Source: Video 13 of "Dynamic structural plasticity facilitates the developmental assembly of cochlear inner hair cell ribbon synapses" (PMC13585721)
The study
The authors culture organs of Corti from mice in the first postnatal week for a short time, film fluorescently labelled presynaptic ribbon precursors and postsynaptic densities in and around inner hair cells, and test whether presynaptic calcium influx matters for their behaviour.

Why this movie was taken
It is a check on the culture system, not a film of ribbons. The explant is from a SNAP25-2A-GCaMP6s mouse, taken at postnatal day 5 and kept 1 day in vitro. No drug or stimulus is mentioned. GCaMP6s is a calcium sensor, brighter when calcium rises; the authors use its expression in spiral ganglion neurons as a readout of postsynaptic activation by transmitter release from inner hair cells. Single panel, one channel in false colour; no colour key is given, but dark blue appears to be low and yellow high signal. One frame every 0.78 s for about 5 min; clock at top left (h:min:s). Scale bar 25 µm. No structures are labelled in the frames.

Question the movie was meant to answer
Does the calcium signal in an unstimulated culture change over time, and if so where, when and in what pattern?

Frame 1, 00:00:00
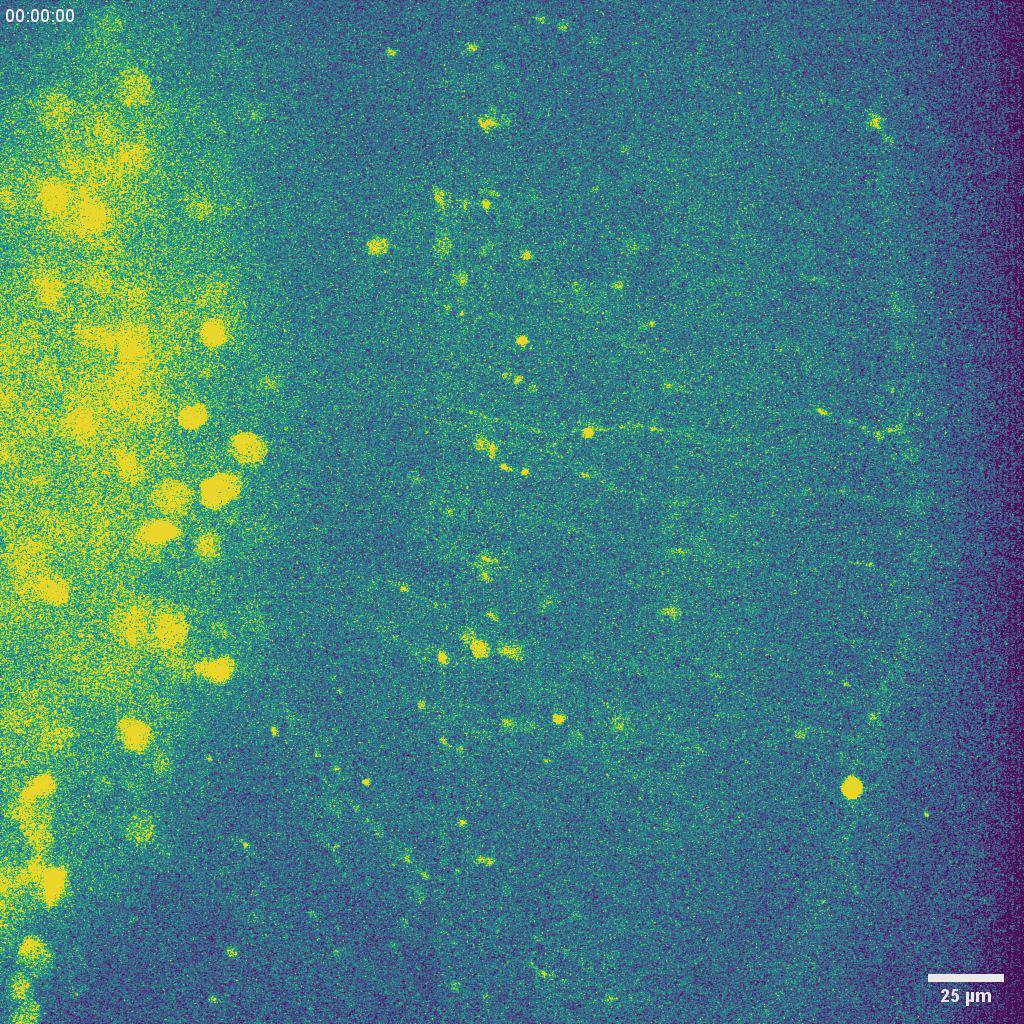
The culture preserves part of the developing cochlear circuit: sensory hair cells and the spiral ganglion neurons that carry their output toward the brain. Before hearing begins, at about P12 in mice, other work shows that supporting cells in Kölliker's organ release ATP, which acts back on them and makes them release potassium, and this depolarises the inner hair cells (PMC7015667). Calcium then enters through CaV1.3 channels and triggers glutamate release at ribbon synapses, and the ganglion neurons fire in bursts. This movie asks whether such unprompted activity survives a day in culture, using GCaMP6s calcium in the neurons as the readout.

The crowded, rounded bodies about 10 µm across are most likely spiral ganglion somata, with deeper, out-of-focus cells adding a diffuse glow. Faint, beaded processes cross the tissue beyond them, probably neurites heading into the sensory epithelium. The puncta along a loose band could be varicosities, terminals or fibres cut by the focal plane. Hair cells are not identifiable, and efferent axons might also carry the sensor.

Somata already differ in brightness, but one frame cannot separate high calcium from strong sensor expression, focus or a damaged, calcium-loaded cell. The brightest are near display saturation, which could hide further rises. Activity must show itself as rises and falls within the same cell.

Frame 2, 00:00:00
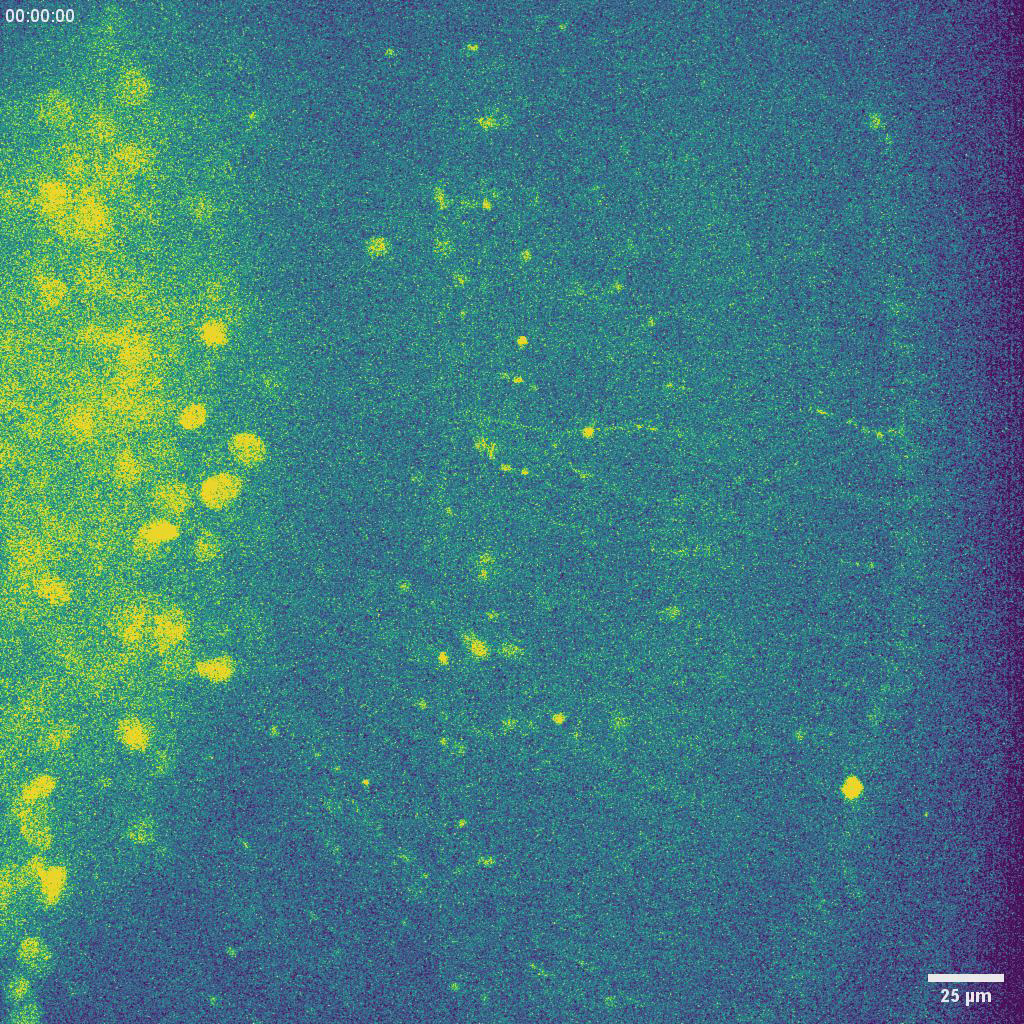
No neuron can be said to have fired in this interval, which lasts under a second because the clock still reads zero. The somata, the out-of-focus glow around them and many of the puncta and fine processes across the explant all dim slightly together, and no soma or neurite clearly brightens against that trend.

Calcium clearance after a burst should differ from cell to cell, since GCaMP6s takes around a second or more to decay and only neurons that had been active would fade. A dip shared by nearly everything more likely comes from early photobleaching or settling illumination, although the tail of a network-wide event before filming began cannot be excluded.

The brightest somata and the isolated round body far from the ganglion stay bright and in place. That fits strong expression or sustained high calcium, but it is too short a time to tell these apart. Any later transient must stand out from this shared drift.

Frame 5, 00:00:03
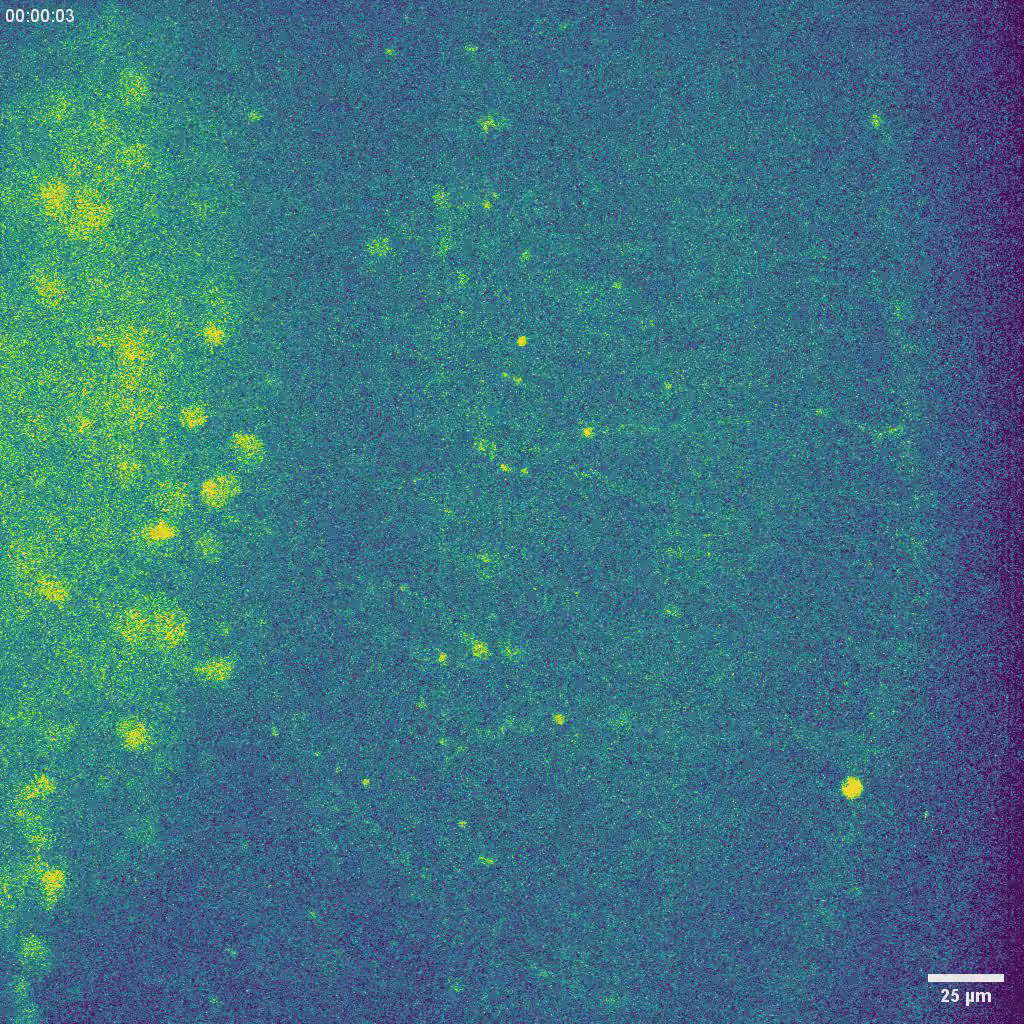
The spiral ganglion neurons are losing GCaMP6s signal together, in a steady decline over about two seconds, with no soma or neurite rising against it. The fall is no longer slight: somata at the ganglion edge that looked saturated now appear grainy and dimmer, the glow of deeper cells fades, and the beaded neurites become harder to follow. The earlier impression that the brightest somata were holding their level was therefore only display saturation.

The fade is not confined to neurons: the tissue between ganglion and epithelium, where few cell bodies or fibres are in focus, and the dim margin beyond the epithelium lose about a tenth of their signal too, while the ganglion loses somewhat more. A decline shared this widely fits bleaching or light-driven dimming of the sensor at illumination onset better than calcium being pumped out after a burst, although recovery from an unseen burst could add to it in the ganglion.

The isolated round body and a few compact puncta hold up better, perhaps because they are calcium-loaded, damaged or still above the display ceiling. A later rise in the same somata would show that they can still respond, whatever caused this fall.

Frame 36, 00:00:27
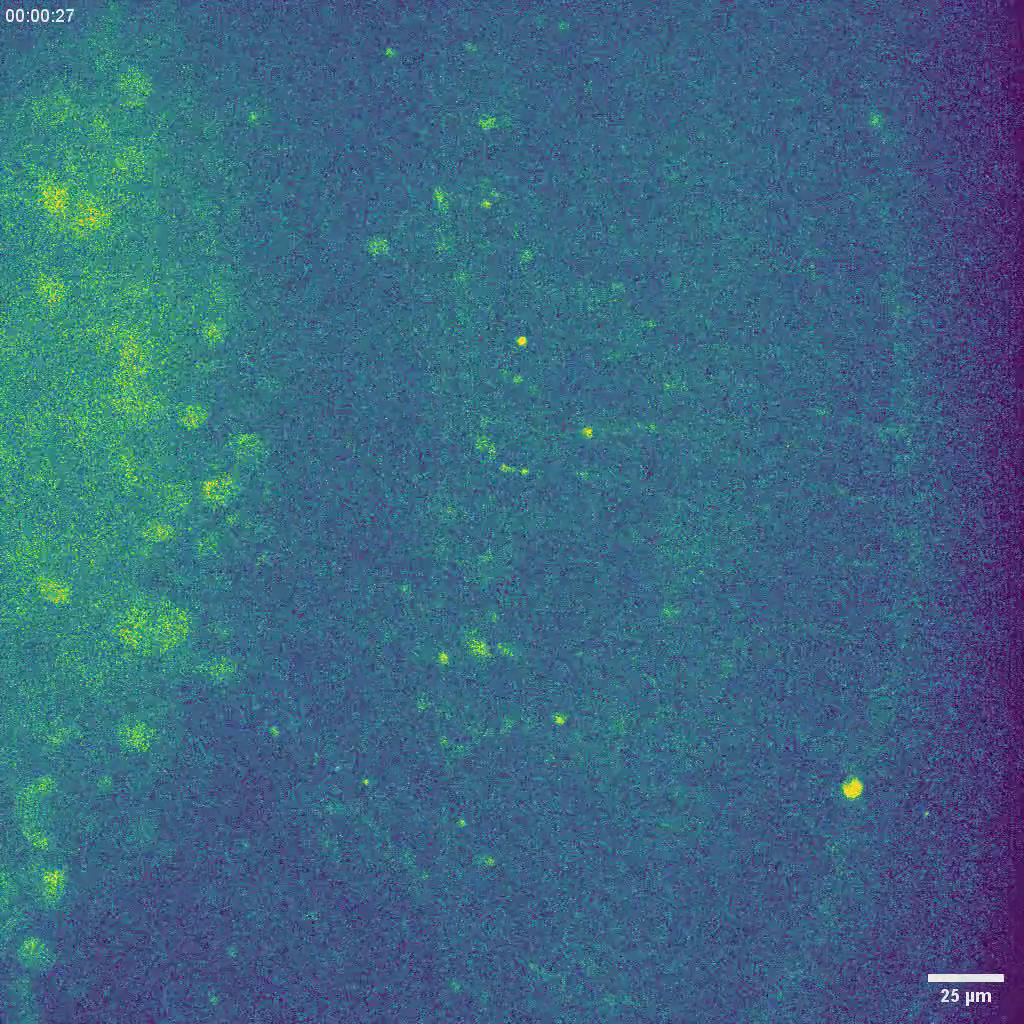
The spiral ganglion fibres fire a burst of activity on their own, so the circuit still works after a day in culture. At about 21 s, GCaMP6s rises in a few short, comb-like terminals along only some 15 µm of a curved row. Within about 1.5 s the activity spreads both ways to roughly 125 µm, past the isolated round body, and into radial fibres running back toward the ganglion. It is almost gone by 25 s, so the whole transient lasts about 4 s.

That row probably marks the inner hair cells, perhaps a dozen neighbours, with the fibre endings contacting them. Elsewhere along the row the terminals stay dark, as expected if supporting cells at one place depolarised a local group of hair cells, whose glutamate then excited the fibres. That trigger is inferred, not seen. The deeper ganglion glow also rises, in the part facing the active stretch, but most edge somata hardly respond.

The somata otherwise fade slowly and do not recover, which now favours bleaching over a burst before filming.

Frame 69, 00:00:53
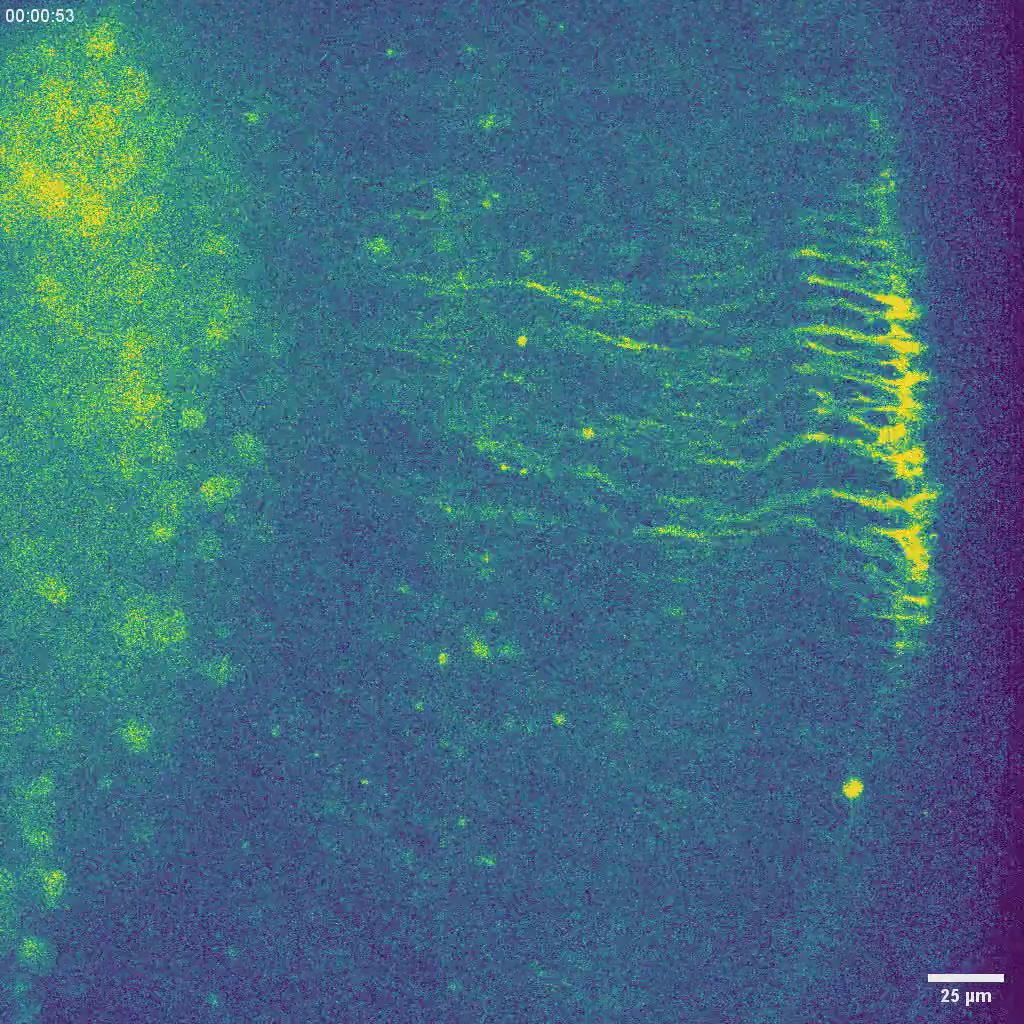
The spiral ganglion fibres fire twice more, first as a small local burst and then as a wave that travels along the presumed inner hair cell row. At 37-39 s GCaMP6s rises in terminals along only about 40 µm, at a site quiet in the first burst, and the ganglion barely responds. After about 10 s of rest, activity enters from the end of the row farthest from the round body at 49 s. By 53 s its leading edge is roughly 220 µm into view, having advanced at about 50-60 µm/s, while the terminals recruited first fade.

This speed is close to the spread between inner hair cells in living pre-hearing mice (61 ± 38 µm/s), which outruns the supporting-cell calcium wave (22 ± 8 µm/s) by an unknown mechanism (PMC11695946). The wave here therefore probably reflects neighbouring hair cells depolarising in turn and releasing glutamate, but neither hair cells nor supporting cells are visible, and efferent fibres could contribute.

Individual radial fibres can be followed much of the way to the ganglion, where the patch facing the entry point brightens first and activity then shifts along with the row. The recovery of signal there, including one edge soma, shows that the earlier fading did not reflect lost responsiveness. The round body shows no change.

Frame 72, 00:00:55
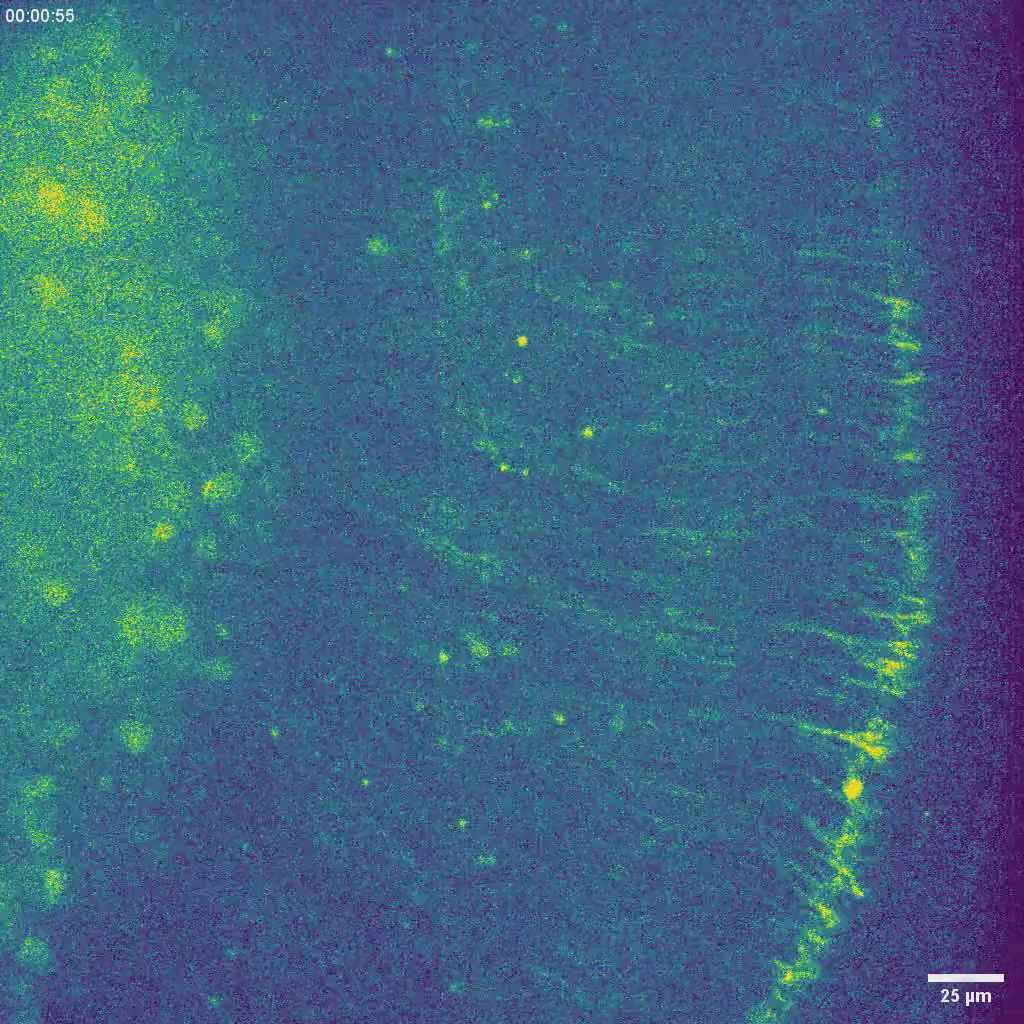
The burst keeps travelling along the presumed inner hair cell row: over about 2.3 s, terminals that were strongly active lose most of their GCaMP6s signal, while their neighbours ahead light up in turn. The end behind only fades, so spread is one-way here. Each stretch clears within a few seconds, as expected when drive stops and calcium is removed. The active radial fibres shift with it, but the ganglion somata only dim slightly, with no clear new response yet.

The front slows to roughly 15-25 µm per frame, then appears across at least another 90 µm within one 0.78 s frame. Supporting-cell calcium waves in living pre-hearing cochleae spread at about 22 µm/s, whereas activity passes along inner hair cells about three times faster (PMC11695946). The slow steps could fit either, but the last jump exceeds both averages. Hair cells ahead of the front may therefore have been close to threshold already, or a second trigger may have started beyond the field.

The isolated round body lies in this row; saturation could hide a response, so excluding it from the circuit was premature.

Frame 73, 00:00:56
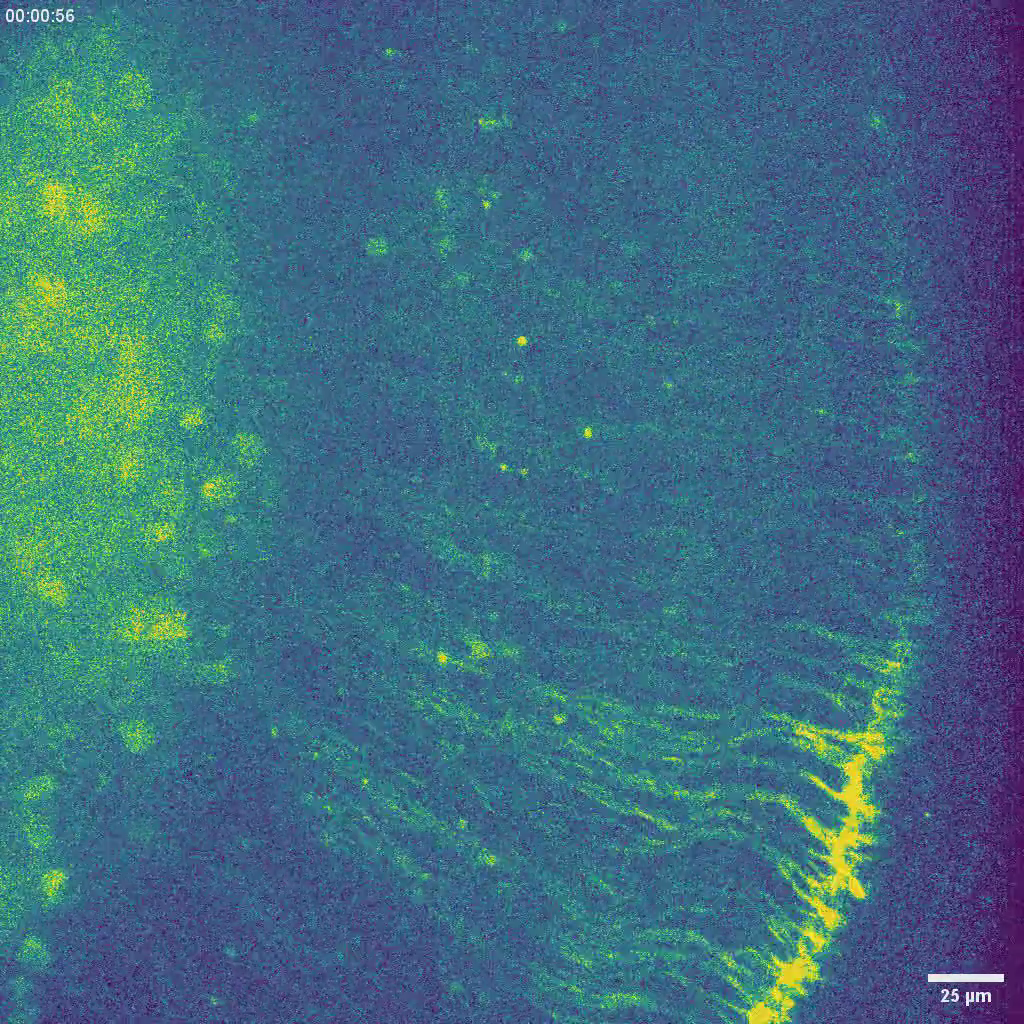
The spiral ganglion fibres in the newly recruited stretch now fire strongly together, and the activity reaches far back toward the ganglion. In about a second, GCaMP6s in their terminals climbs from moderate to saturating along more than 100 µm of the presumed inner hair cell row, continuing out of view. Bundles of radial fibres appear over more than 150 µm of their length. Calcium diffusion could not cover that distance so quickly, so action potentials probably travel down the fibres and open calcium channels along the way.

The stretch active earlier falls almost to baseline, so its drive has probably ended. The near-simultaneous rise among neighbours here could mean that one potassium release from supporting cells reached many hair cells in parallel. Yet this stretch is also the next in line after several seconds of ordered travel, so spread from hair cell to hair cell remains possible, and the frame interval is too long to separate them.

The ganglion follows the same order: the part facing the new stretch brightens from near baseline within this frame, while the part that faced the earlier stretch dims. Out-of-focus light still prevents matching single fibres to somata. The round body is now lost among saturated terminals, so its response remains unreadable.

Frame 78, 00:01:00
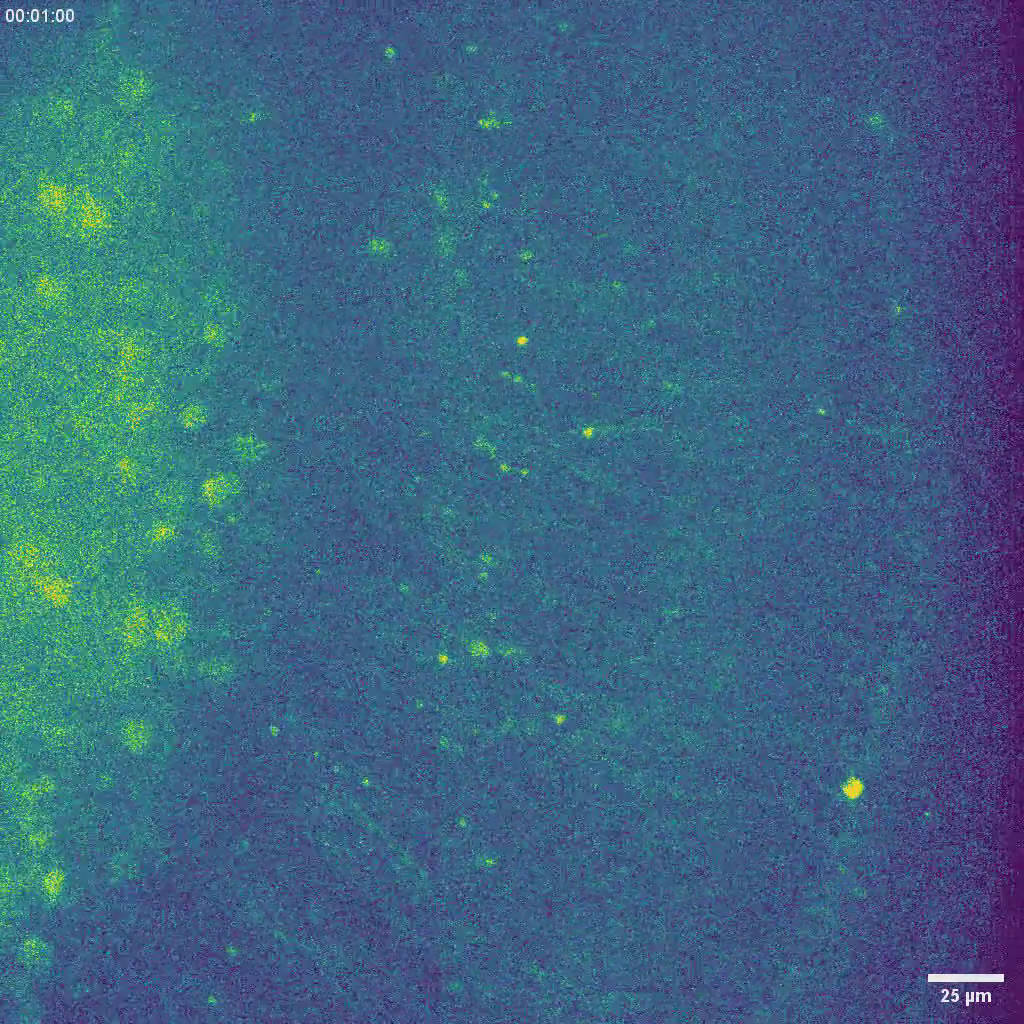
The burst ends, and the spiral ganglion fibres return to rest within about 3 s. GCaMP6s in the terminals drops from saturation to faint traces by 58 s and near baseline by 60 s. That is close to the sensor's own decay, so glutamate drive probably stopped abruptly around 56-57 s instead of tapering off.

The shutdown is uneven. At the edge of the stretch nearest the earlier-active terminals, a loop of endings about 10 µm wide brightens while its neighbours fade, then clears too. It probably surrounds the base of one inner hair cell that released glutamate slightly later, so cells share a drive but keep some individual timing.

Oblique fibres nearer the ganglion outlast most of the terminals, fading only around 59 s. They may serve hair cells recruited later beyond the field, or clear calcium more slowly. The ganglion glow also subsides.

The round body remains at the display ceiling throughout, suggesting a damaged or calcium-loaded structure, though saturation still hides any response.

